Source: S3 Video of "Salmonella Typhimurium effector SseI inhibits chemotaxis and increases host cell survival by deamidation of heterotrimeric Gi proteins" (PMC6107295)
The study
The authors ask what the secreted effector SseI does to host G proteins, and how this relates to signalling, survival and migration of mouse macrophages and dendritic cells.

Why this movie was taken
It compares two forms of the G protein subunit Gαi2 in bone marrow-derived dendritic cells from Gnai2-/- mice, which lack Gαi2. No bacteria are mentioned for this movie. Left panel: cells transfected with wild type Gαi2. Right panel: cells transfected with Gαi2 Q205E, in which the glutamine involved in GTP hydrolysis is replaced by glutamate. Cells are in a 3D collagen gel with a CCL19 chemokine gradient; the wedge at the right is widest and darkest at the top, taken to mean most CCL19 there. Greyscale looks like transmitted light. Green is not explained; it probably marks transfected cells (unsure). Thin coloured lines are tracks of migrating cells. Time-lapse of 4 h in 120 frames, so about 2 min apart if evenly spaced (inferred). No clock or scale bar.

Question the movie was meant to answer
How do Gnai2-/- dendritic cells expressing each form of Gαi2 move in a CCL19 gradient, in direction and in speed?

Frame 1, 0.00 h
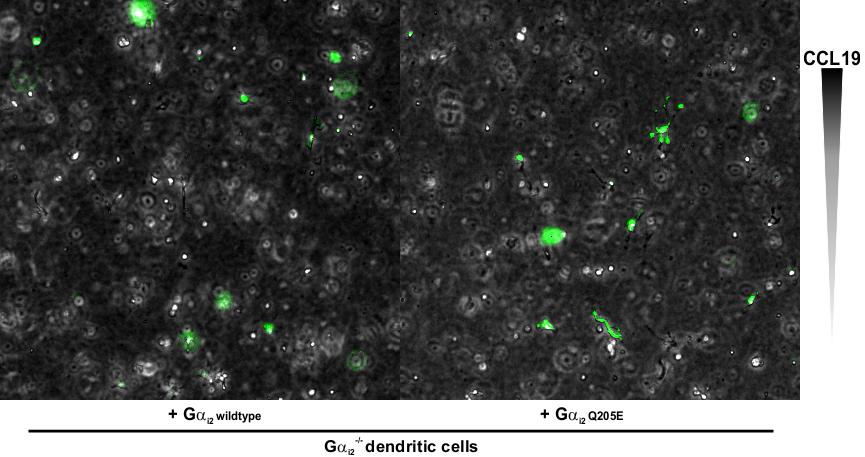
Dendritic cells embedded in collagen are poised to read a CCL19 gradient, which they sense through CCR7, a receptor that couples to Gi proteins. Normally the bound receptor makes Gαi swap GDP for GTP, freeing Gβγ to drive local actin growth at the front, while actomyosin contraction squeezes the cell through the matrix. GTP hydrolysis by Gαi then resets the switch, so signalling can keep following the gradient. Glutamine 205 is needed for that hydrolysis. Q205E should therefore hold Gαi2 active for longer, and it copies the product of glutamine deamidation, a modification known from the toxin of *Pasteurella multocida*. The experiment asks whether cells rebuilt with this form still steer towards CCL19, and how fast they move.

Only a minority of cells carry the presumed transfection marker; the many unmarked ones probably lack Gαi2 and serve as an internal comparison. Most marked wild-type cells are round or compact, several blurred because they lie at other depths in the gel. Among the Q205E cells, one is long and sinuous and another branched, alongside compact ones, so some are already polarised or extending processes. Thin, elongated unmarked profiles occur in both populations. No tracks are drawn yet, so neither speed nor direction can be judged.

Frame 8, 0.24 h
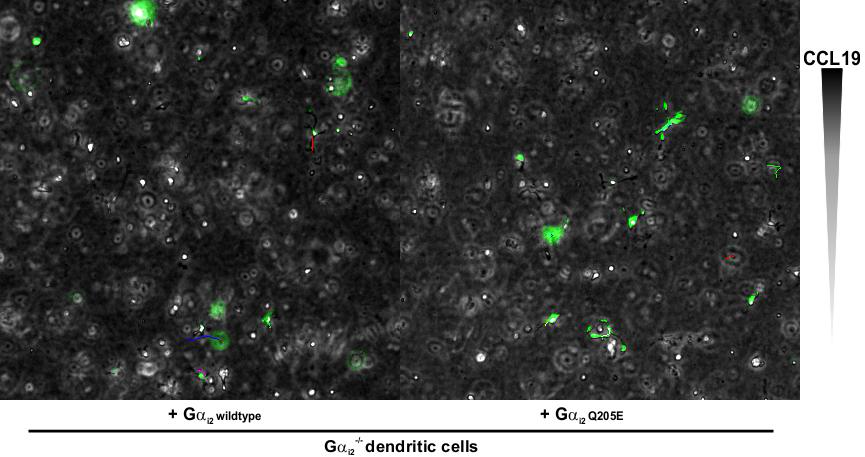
Cells in both populations are remodelling and beginning to move, but neither yet shows a shared course toward CCL19. Among the wild-type cells, one rounded cell moves sideways across the gradient, leaving a track about one blurred cell diameter long. A slender cell first moves down-gradient, then turns back up it, and a compact cell nearby spreads short processes and shifts slightly up-gradient. Such probing and reversal probably means competing protrusions have not settled into one stable front, as the cells sample both chemokine and matrix pores.

The Q205E cells can clearly reorganise their actin. The branched cell redraws its arms within minutes and becomes an oblique, elongated body with only a small up-gradient shift, while the sinuous cell folds into an arc around a round profile, so its earlier length did not mean sustained forward travel. The mutant has therefore not frozen the protrusive machinery, but the tracks are too short to compare speed or steering.

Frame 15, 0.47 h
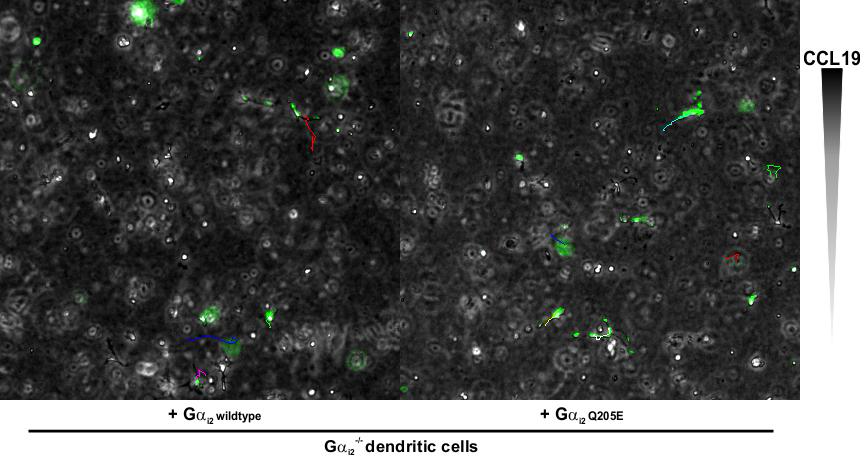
Some cells of both genotypes now hold one front long enough to travel, but their headings still differ. The slender wild-type cell has resolved its earlier reversal: it climbs toward CCL19, then veers sideways, while the blurred wild-type cell continues across the gradient.

The branched Q205E cell shows how travel begins. It withdraws its competing arms within a few minutes, forms a broad front and a narrow rear, then advances obliquely, more across the gradient than up it. One front has probably outcompeted the others while actomyosin pulls in the rear. Q205E therefore permits polarity and persistence, at least here, although remaining Gαi proteins such as Gαi3 could contribute.

Other Q205E cells differ: a compact one climbs obliquely, a large blurred one drifts down-gradient, another stretches across the gradient with little displacement, and the arc-shaped cell extends arms in opposing directions around its neighbour. Choosing a front and aligning it with CCL19 are separate steps, and alignment cannot yet be compared.

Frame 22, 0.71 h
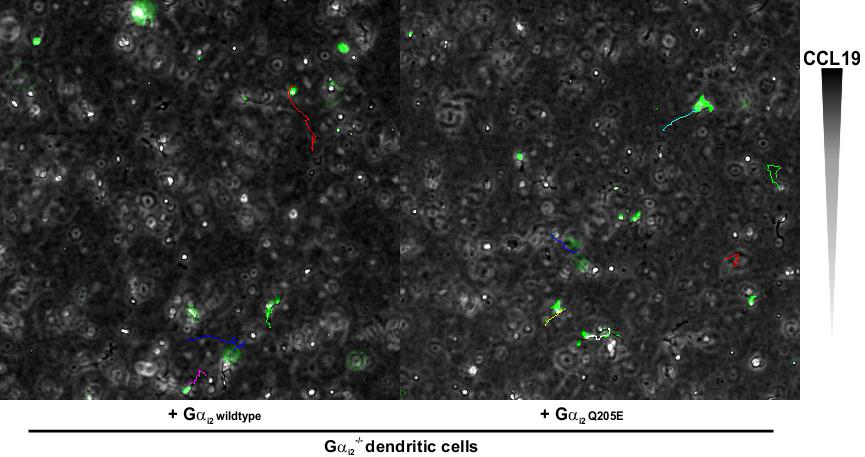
Wild-type cells are beginning to show up-gradient steering, though not all of them. The slender cell keeps climbing towards CCL19 with a sideways component, then shortens into a compact body, probably as its rear is pulled in. A second cell, until now compact and nearly stationary, sends short processes out and back for several minutes before stretching up-gradient. By contrast, the blurred wild-type cell has stalled and only jitters, and the compact cell near it has reversed its earlier small shift and moved down-gradient.

The leading Q205E cell still advances obliquely, more slowly than its reshaping suggests: its front narrows, branches and spreads again. Other Q205E cells rework their shape with little net gain; the arc-shaped cell draws its arms in, and another track loops back on itself. Active protrusion with poor displacement would fit a Gαi2 switch that resets poorly, but stalled wild-type cells show that matrix obstruction or ordinary pausing could also explain it.

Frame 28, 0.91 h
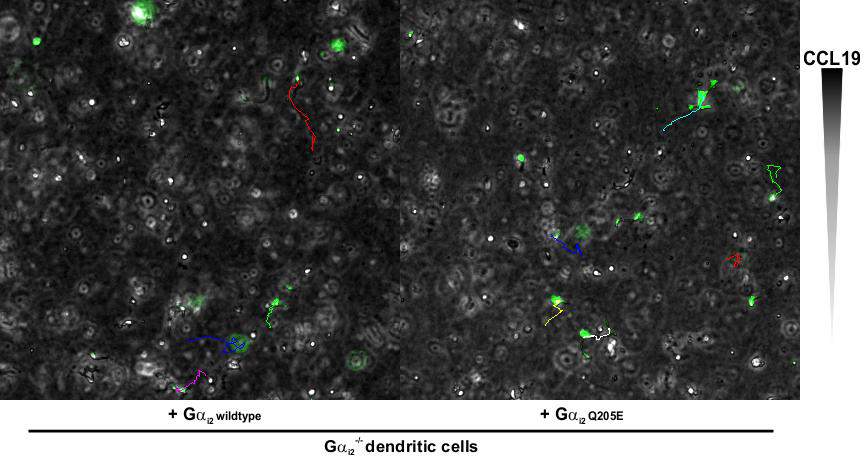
Wild-type cells are still turning protrusion into up-gradient travel only in part. The slender cell, compact at the last note, re-extends a thin process toward CCL19 and its track turns up-gradient again, so its shortening was one phase of an extend-and-contract cycle. The second climber stretches further up-gradient but its body gains little. The blurred cell circles back over its own path, and the cell that had gone down-gradient flattens across the gradient, then slows.

The leading Q205E cell throws a long arm up-gradient while other processes remain splayed behind, and its body barely advances. Probably its fronts are competing again, or its rear is held in the collagen. The arc-shaped cell is now compact with little net gain. Another Q205E cell drops down-gradient, while the oblique climber flips its sideways heading yet still edges upward. Pausing and turning occur in both populations, so a steering defect remains unproven.

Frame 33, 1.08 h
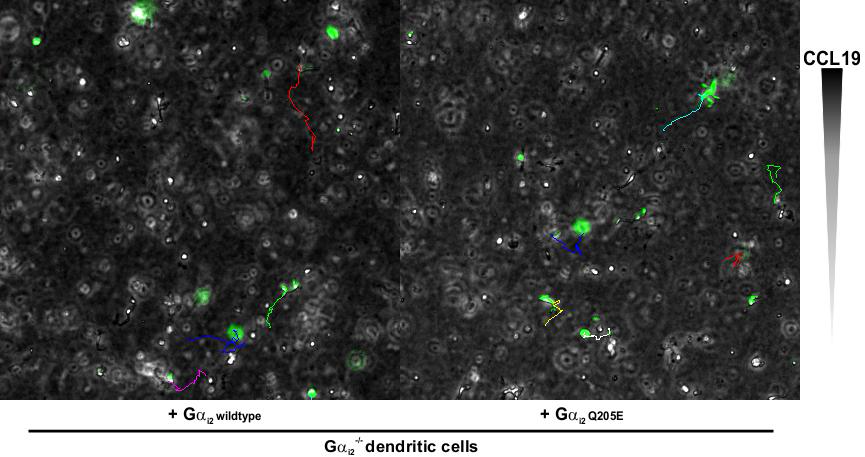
All four tracked wild-type cells now gain ground toward CCL19, the first time they share a heading. The second climber completes the step it had only prepared: its body follows the process it sent up-gradient, the trailing part is drawn in, and the front forks again. This order fits actin-driven extension followed by actomyosin contraction. The blurred cell leaves its loop and shifts up-gradient, mostly early on, sharpening as it probably moves into focus, and the cell that had gone down-gradient turns back up. The slender cell edges further up-gradient but grows faint, perhaps changing depth.

The leading Q205E cell also moves obliquely up-gradient: it gathers its splayed processes into one elongated body, shortens, then bristles with new protrusions. Its rear was therefore not permanently trapped. Other Q205E cells mostly stall, slip sideways or continue slightly down-gradient. Weaker alignment with the mutant is now suggested, but ten minutes and few cells cannot establish it.

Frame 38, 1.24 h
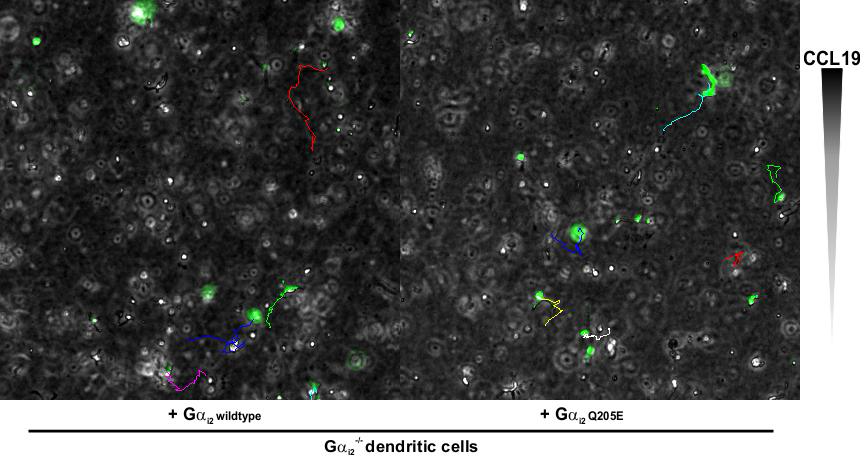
The shared wild-type heading from the last note does not last. The blurred cell travels best, moving obliquely up-gradient away from its old loop while staying rounded. The slender cell, still faint, swings almost directly across the gradient. The second climber's forked front fills into a wedge and then narrows with little further gain, probably a pause while competing fronts resolve. A newly tracked cell at the low-CCL19 edge changes from round to spread and irregular, the reshaping that can precede travel.

The leading Q205E cell replaces its bristles with one long body stretched up-gradient, curved beside a round neighbour, and advances by about half its length. It can therefore align, so Q205E does not abolish directional polarity in every cell. Other mutants mostly stall or shift slightly sideways or backward; one at the side sharpens into focus with little displacement. Beside the formerly arc-shaped mutant a second, body-sized marked lobe appears within two minutes on the low-CCL19 side, either cytoplasm flowing into a down-gradient process or another cell coming into focus. The wild-type climber pauses too, so no clear separation has emerged.

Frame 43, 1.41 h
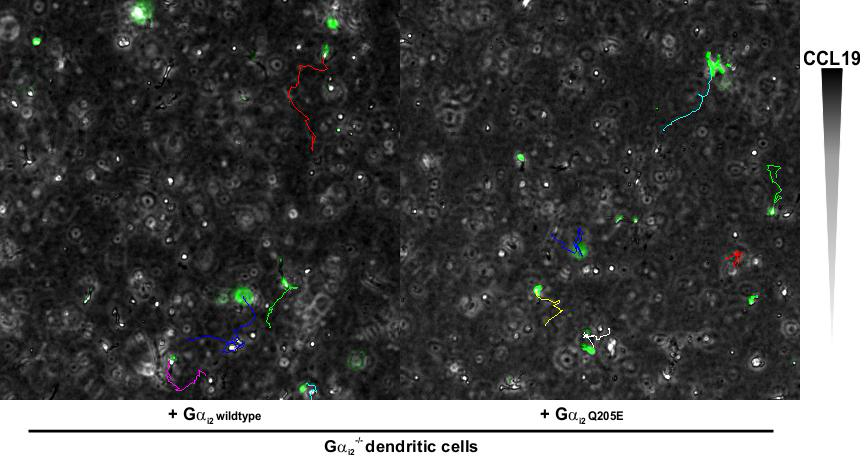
Wild-type cells are again turning polarity into up-gradient movement, but the leading Q205E cell now nearly matches the best of them. The second climber shows the search step: its body stays almost still while a thin process emerges, then lengthens quickly toward CCL19 over the last few minutes. Actin assembly is probably concentrating at this tip, with body contraction still to come. The slender cell is visible again as an elongated profile further up-gradient, so its sideways swing was a detour. The blurred cell continues obliquely upward but slows as it nears another blurred cell, itself drifting sideways, and the cell that once went down-gradient edges up. The newly tracked cell turns mainly sideways.

The leading Q205E cell climbs by most of its body length, almost as far as the blurred wild-type cell in these ten minutes, before its single long body breaks into several splayed arms. Q205E therefore does not by itself prevent efficient climbing. Other mutants lose ground: the large blurred one drops down-gradient, the one at the side continues slightly down, and the track of the formerly arc-shaped cell moves to the low-CCL19 lobe as the upper lobe fades. Either that cell has passed its body down-gradient or a second cell has taken over the track. Poor steering, if it is real, differs between mutant cells.

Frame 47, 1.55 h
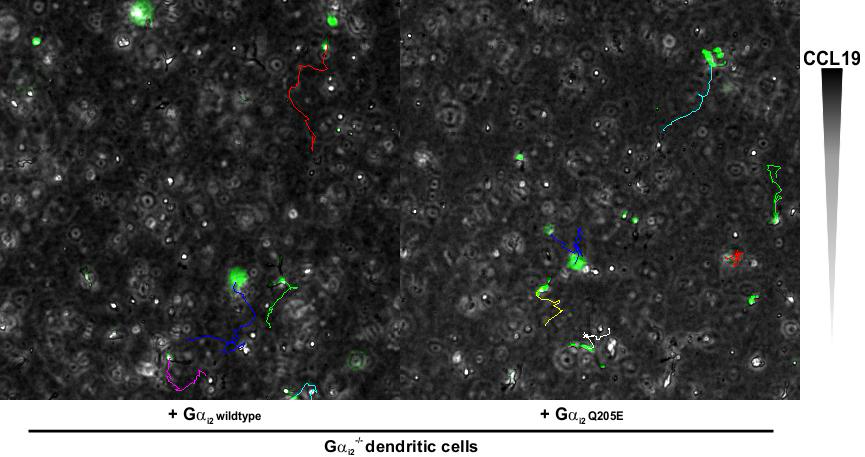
Extension and contraction are again carrying some wild-type cells toward CCL19, while several Q205E cells lose ground. A faintly marked, untracked wild-type cell shows the cycle best: its narrow body keeps a thin tail on the low-CCL19 side, then moves up-gradient as the tail is withdrawn, probably by actomyosin contraction. The blurred cell first slides sideways onto its neighbour, which is no longer distinct, then climbs; overlap in depth hides whether they touch. The slender cell shortens with a small gain. The second climber's body scarcely follows its thin process, so extension alone does not guarantee travel, and the cell at the low-CCL19 edge heads sideways and down.

The leading Q205E cell breaks into lobes and reshapes continually for only a slight advance. The large blurred mutant and the one at the side drop further down-gradient, while the lowest stretches across it. Debris in the same gel stays in place, so bulk gel drift does not explain these retreats, and repeated backward movement favours poor steering over simple immobility.

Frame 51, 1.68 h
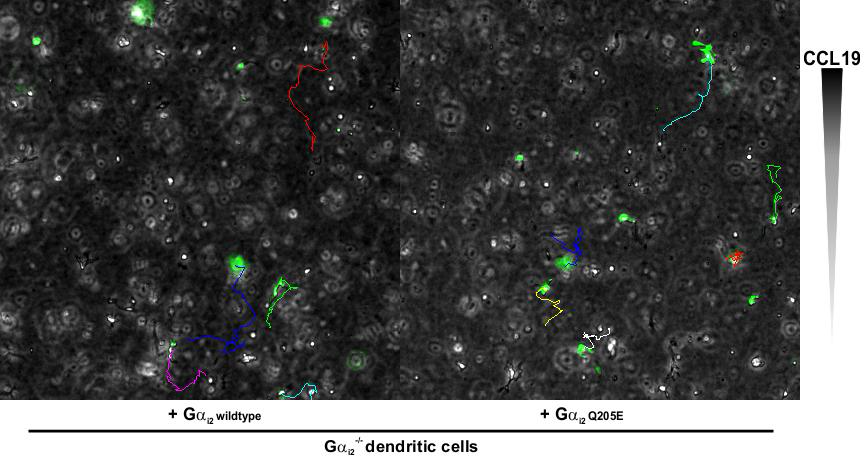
Wild-type cells continue to win up-gradient distance in brief steps separated by reorganisation. The blurred cell climbs again, then slips sideways at the end. The cell that once went down-gradient briefly spreads to one side before moving toward CCL19. The faintly marked, untracked cell moves up early in the interval, then stalls and splays several arms, probably reopening competition between fronts after its rear was pulled in. The second climber loses its thin up-gradient process and lengthens backward along its own path, so that front collapsed instead of drawing the body forward. The slender cell fades near its track end, probably by changing depth.

The leading Q205E cell makes a compact body, a single upward extension and then splayed lateral arms within about eight minutes, with only a slight gain. The large blurred mutant now slides sideways, and the lowest one contracts without climbing. Mutant protrusion and contraction therefore both work, but are poorly converted into up-gradient travel; the wild-type failure warns that this difference is one of frequency.

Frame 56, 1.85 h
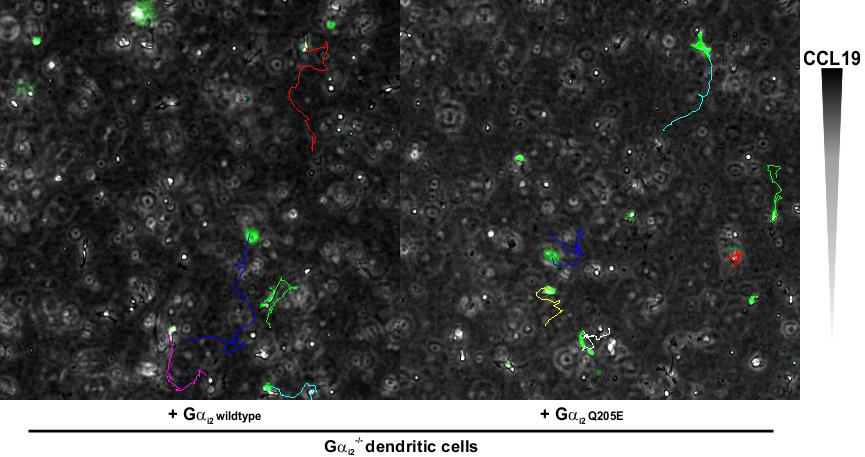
Rounded migration now gives the steadiest up-gradient progress. The blurred wild-type cell leaves its sideways slip and climbs without a pause, gaining more than its own diameter while staying almost spherical. It shows no long leading arm, so contractility or small protrusions hidden by blur may drive it. The cell that once went down-gradient gains a little more toward CCL19. The second climber fails outright: after losing its front, it backs down-gradient and sends new processes that way, so wild-type Gαi2 does not guarantee alignment. The low-edge cell rounds up, then slides mainly sideways. The slender cell disappears at its track end, and within about four minutes the track resumes two cell widths to the side on a clearly marked body beside a small unmarked one, either a fast sideways step or a tracking switch.

The leading Q205E cell gathers its arms into one thick body, then forms a wedge with an up-gradient tip, for a modest advance. The large blurred mutant moves mostly sideways, the lowest lengthens with little gain, and others stall. Q205E cells still polarise, but convert this into less travel than the best wild-type cell.

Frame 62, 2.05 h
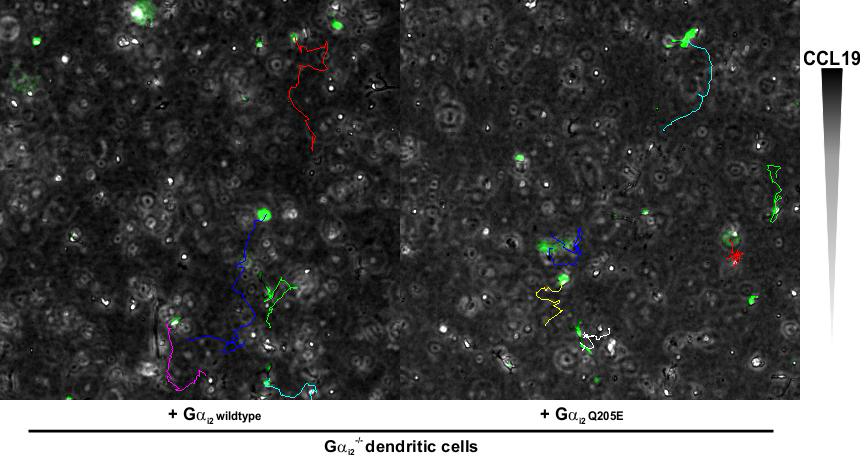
Wild-type cells divide between rapid climbing and rebuilding a lost front. The rounded cell climbs by about two of its own diameters, most of it in the first four minutes, slips sideways, then resumes a slower climb, remaining spherical even as it sharpens into focus. This weakens my idea that blur hid its protrusions, at least large ones, and favours contractility or small blebs. The second climber extends further down-gradient at first, then draws in, and within about eight minutes sends a new process up-gradient and sideways. Its body hardly moves, but it has replaced its misdirected front. The low-edge cell likewise puts a thin process up-gradient, partly loses it, then extends again without following.

The leading Q205E cell splays its up-gradient wedge into lateral arms, then gathers into an oblique body, shifting mainly across the gradient. A compact mutant below the large blurred one, however, climbs by about its own diameter, so up-gradient movement is not exclusive to wild type. Others gain little; one blurs while shifting upward, so depth change may contribute.

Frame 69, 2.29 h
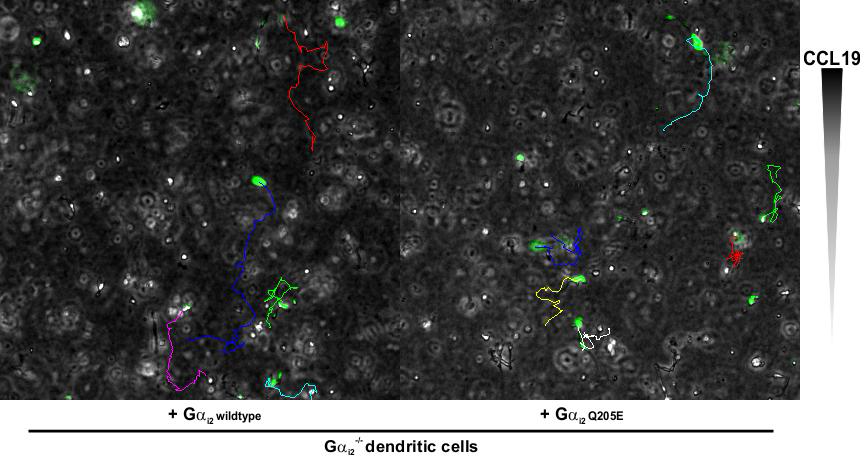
The rounded wild-type cell now combines speed with steering, climbing by more than two of its own diameters. It first slides sideways, then lengthens up-gradient, rounds up and ends as an oblique oval as its path bends to the other side. Such whole-body deformation without a visible long arm fits contractile squeezing through collagen pores, so this cell is less strictly spherical than I described. The cell that once went down-gradient moves obliquely upward, and the slender cell, faint, also climbs toward the high-CCL19 edge. The second climber, however, loses its newly re-formed front, and its body shifts down-gradient; the low-edge cell withdraws one upward process and sends out another with little travel.

The leading Q205E cell splays toward high CCL19, then contracts into a compact body that slips slightly back. A marked tip stays well ahead of it on a thin process that can be followed back to the body, so the cell keeps a long arm toward CCL19 without moving along it. The compact mutant that had climbed now stretches and moves across the gradient, while the lowest rounds up with a slight gain. Mutant contraction works, but these cells do not sustain upward travel; wild-type cells vary too.

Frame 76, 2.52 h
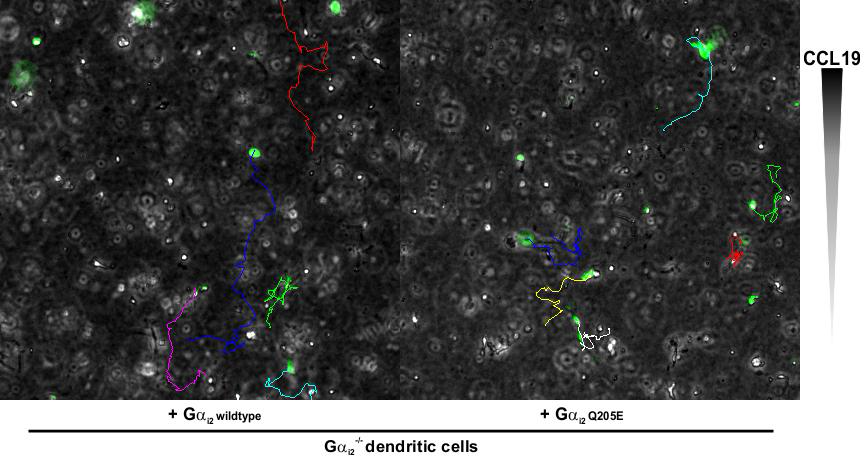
Wild-type cells now advance together toward CCL19. The rounded cell climbs about two more diameters, alternating between round and slightly elongated without a long arm, then pauses and rounds up. This supports contractile squeezing in short cycles. The cell that once went down-gradient moves obliquely upward, and the low-edge cell finally travels: it gathers its processes into a compact body, shifts sideways, then stretches up-gradient. The second climber withdraws its down-gradient processes and sends one toward CCL19, and its body climbs by about two of its own widths, regaining the ground it had just lost. The slender cell is visible again at its track tip and then leaves the field on the high-CCL19 side.

The leading Q205E cell keeps its long, marked-tipped process toward CCL19 for most of the interval, then withdraws it within the last few minutes and backs down-gradient and sideways as a broad, splayed body; overlap with a blurred marked neighbour complicates this final shape. Other mutants move mainly sideways, while the one at the side turns obliquely upward. Q205E protrusions can point toward CCL19 and persist for many minutes, but here the body does not follow and the front is finally lost.

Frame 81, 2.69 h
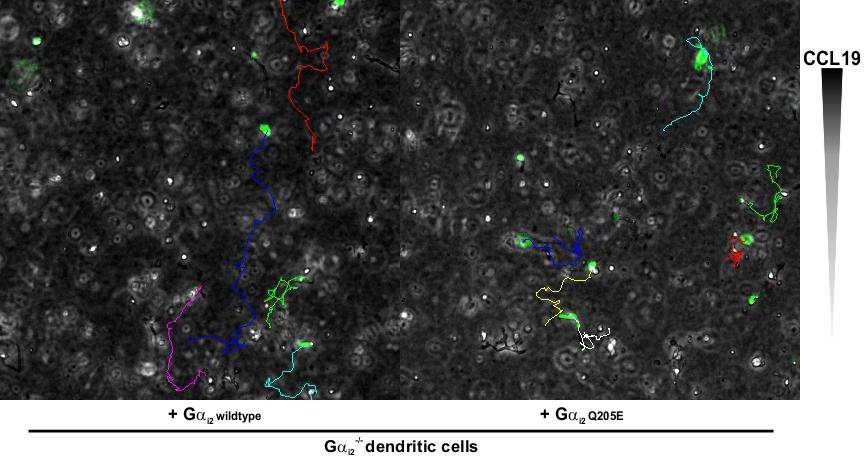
Two wild-type cells keep converting shape changes into climbing. The rounded cell gains about two more diameters, flattening sideways, rounding, then pointing a short tip toward CCL19 before it becomes compact and lobed. The low-edge cell, a poor traveller for its first hour, climbs by a similar distance while alternating between compact and extended forms, then stretches across the gradient. Repeated extension and rounding fits front protrusion alternating with actomyosin contraction. The second climber extends obliquely upward and advances a little; the cell that once went down-gradient stalls.

The leading Q205E cell draws its splayed form into a compact, elongated body but slips further down-gradient. The blurred material beside it separates and fades, so some of the breadth I assigned to it belonged to a neighbour or another depth. The lowest mutant rounds up, then stretches sideways; the compact one gains slightly, and the side one shifts mostly sideways. Their contraction works, but rarely produces net climbing, consistent with poor gradient steering.

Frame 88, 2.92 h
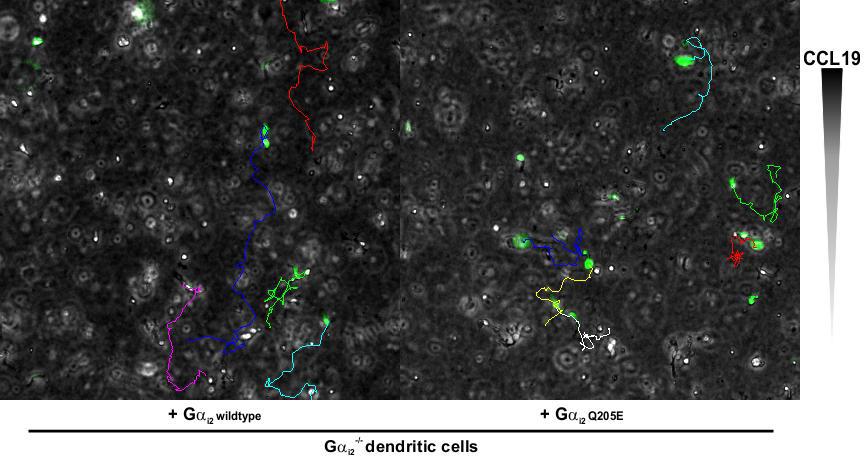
The two populations overlap strongly in this interval: the rounded wild-type cell pauses while two Q205E cells climb. The rounded cell slips back by roughly its own diameter, then stretches along the gradient into two lobes without net gain, so its contractile cycle continues but no longer yields travel. The low-edge wild-type cell is now the best climber: stretched across the gradient at first, it gathers itself, moves sideways and climbs obliquely by more than two of its own diameters. The cell that once went down-gradient pulls back and shifts sideways, and the second climber mostly stalls.

Among the mutants, the one at the side climbs obliquely by about two diameters, mostly in the second half, as its marker brightens, perhaps partly from entering focus. The lowest one, stretched across the gradient, also draws itself sideways and up-gradient. Q205E therefore does not prevent up-gradient bursts, even in cells that had earlier moved down. The leading mutant reshapes from compact to wedge-like to oval, but travels across the gradient, so its propulsion is intact while its heading stays wrong. The compact mutant barely moves. Any steering defect therefore lies in how long alignment lasts.

